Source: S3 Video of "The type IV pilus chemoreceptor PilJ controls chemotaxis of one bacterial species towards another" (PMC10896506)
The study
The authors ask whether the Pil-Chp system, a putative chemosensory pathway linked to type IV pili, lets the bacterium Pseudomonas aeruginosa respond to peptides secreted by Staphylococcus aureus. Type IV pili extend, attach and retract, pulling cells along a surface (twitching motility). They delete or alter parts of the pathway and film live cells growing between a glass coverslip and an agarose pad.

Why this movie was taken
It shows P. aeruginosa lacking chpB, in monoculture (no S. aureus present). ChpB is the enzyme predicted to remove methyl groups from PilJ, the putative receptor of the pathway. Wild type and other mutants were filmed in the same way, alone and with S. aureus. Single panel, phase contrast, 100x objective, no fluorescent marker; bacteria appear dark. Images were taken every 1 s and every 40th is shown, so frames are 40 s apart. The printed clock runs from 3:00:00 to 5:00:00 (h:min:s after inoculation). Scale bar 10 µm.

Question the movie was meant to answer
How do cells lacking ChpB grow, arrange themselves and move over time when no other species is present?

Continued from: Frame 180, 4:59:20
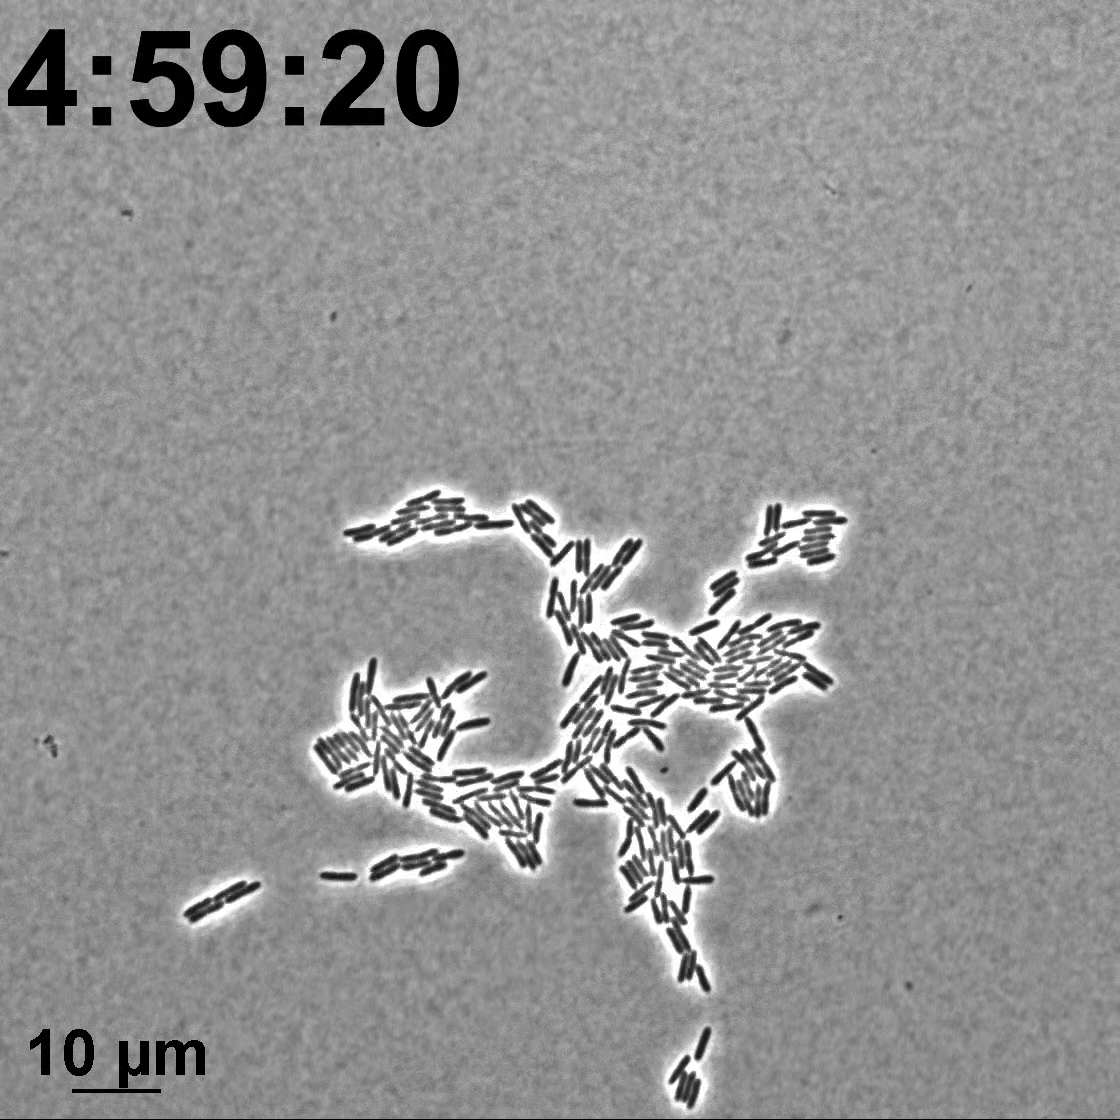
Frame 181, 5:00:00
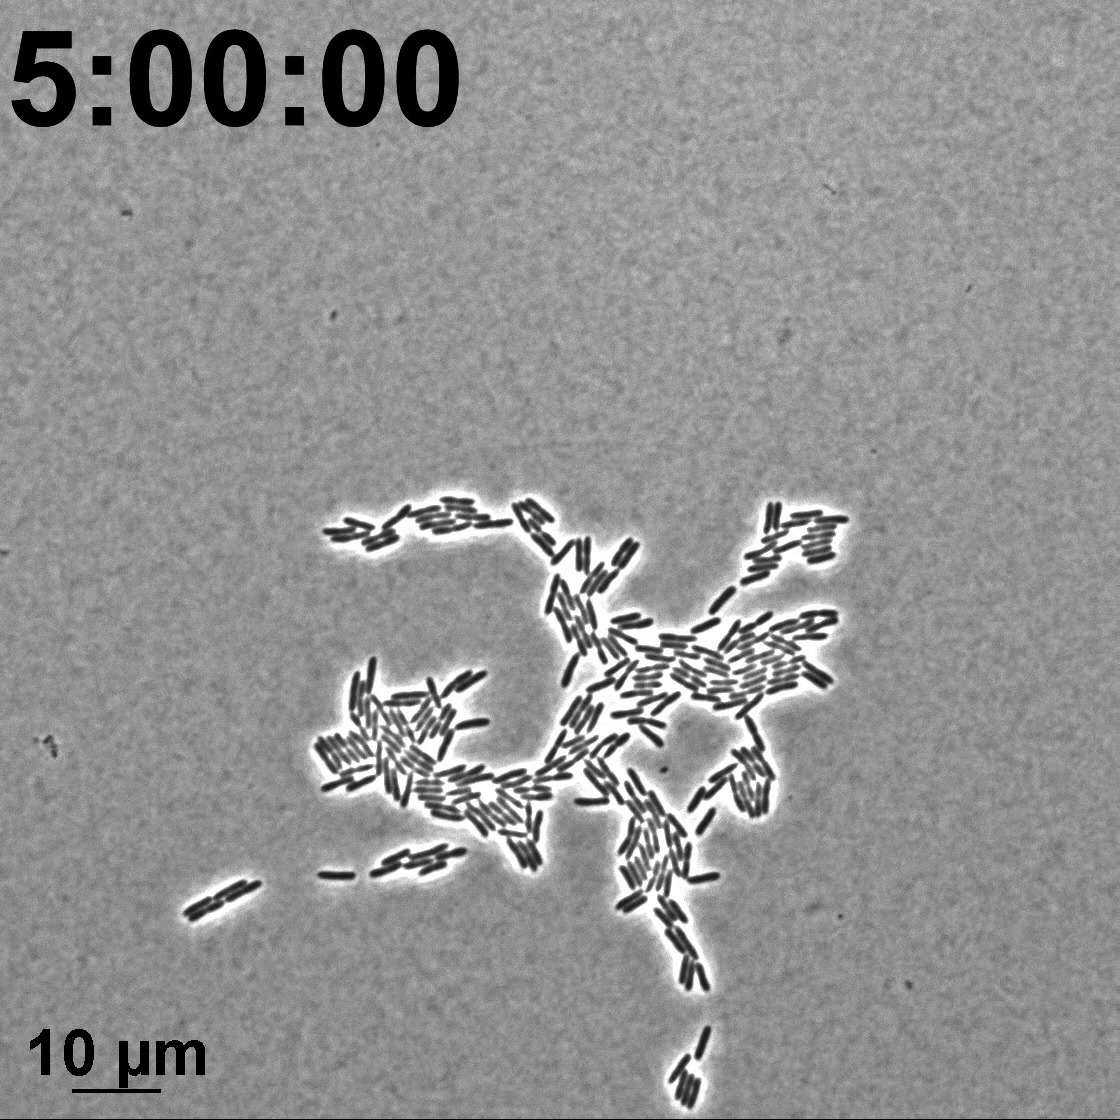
The *chpB* mutant cells end the movie still trading partners. The fourth arm's end group now stretches internally: its front rods gain about 2 µm while the rear rod stays put, leaving about one rod joining the two halves, as expected if front pili outpull cells that still grip. Toward the outermost upper packet, rods of the small stack slide outward and join it, leaving one rod nearly bridging to the body, so followers again restore a link to resting cells. Body rods advance their flank about 2 µm, while gaps open at the junction with the first arm. The front group, lone rod and packet beyond that arm stay put.

Over two hours, growth has raised 32 cells to just over three hundred, more than three doublings at about 36 minutes each, while probable twitching has drawn them into branches and packets. Without ChpB or *S. aureus*, cells are clearly motile, but separation is mostly in groups, and isolated rods are mainly left behind. Whether this differs from wild type needs the companion movies.

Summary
*P. aeruginosa* lacking ChpB grows as a monolayer and rearranges itself, probably by type IV pilus retraction acting on top of growth. Without ChpB, PilJ should stay more methylated, but this movie reports neither signalling nor pili. Thirty-two rods in one curved cluster (3:00:00) become just over three hundred by 5:00:00, a little over three doublings at about 36 minutes each. Growth supplies cells and probably pressure; twitching probably supplies the abrupt steps. The first arm slides out by 3:08, and others follow in lunges and stalls, including a fourth by 4:14:40 and a fifth after 4:38:00. From about 3:51 links thin, break and soon refill; the first arm alone is cut off and rejoined several times. Later separations last longer: a packet leaves the first arm by 4:37:20, and small groups leave other tips from 4:42:40. At 4:52:40 single rods stand alone, mainly because companions moved off; followers reach some by 4:56:40. At 5:00:00 branches, packets and one lone rod remain, mostly within micrometres of neighbours.

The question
Without another species, cells lacking ChpB keep growing, align into rafts and branches, and move in stop-start steps, mostly in groups. The movie answers this descriptive question clearly for one colony: 3:00:00, 4:14:40 and 5:00:00 show compact cluster becoming branched network, while 4:44:40 and 4:52:40 show detached groups and isolated rods. Displacement of groups already detached (4:48:00-4:52:40), and one rod's 7 µm run past a resting rod by 4:55:20, are the best evidence for active motility rather than growth. No rod makes a sustained solitary journey. Raft movement is also how wild type behaves in monoculture [PMC6910820]. In the wild-type movie filmed the same way, a colony with about as many cells is a more filled raft with shorter arms, so the mutant's open network may be a real difference, but this is one colony of each. The movie cannot test the response to *S. aureus*.

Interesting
1. Followers often restore links while cells ahead rest (4:54:00, 4:56:40). Pili might grip neighbours, or reversing cells may meet by chance. The pattern is fairly sure, the cause uncertain. Label pili, track cells at 1 s, compare encounters with randomised tracks, and repeat in *pilA* (no pili) and *pilT* (poor retraction) mutants.

2. Neighbouring rods behave differently: one stays still from 4:52:00 to the end while companions leave and another rod slides past it. This could reflect different pilus activity, cAMP or cyclic-di-GMP levels, or local adhesion. The difference is clear, but rests on few cells. Image reporters for both messengers with labelled pili, and follow lineages.

3. Lasting separation appears mainly after about 4:37, though lunges began much earlier. Cells may change with time on the surface, for example by raising cAMP, or more edges may simply give more chances. This is tentative, from one colony. Start colonies from different founder numbers, normalise detachment to edge cells, and monitor a cAMP reporter.

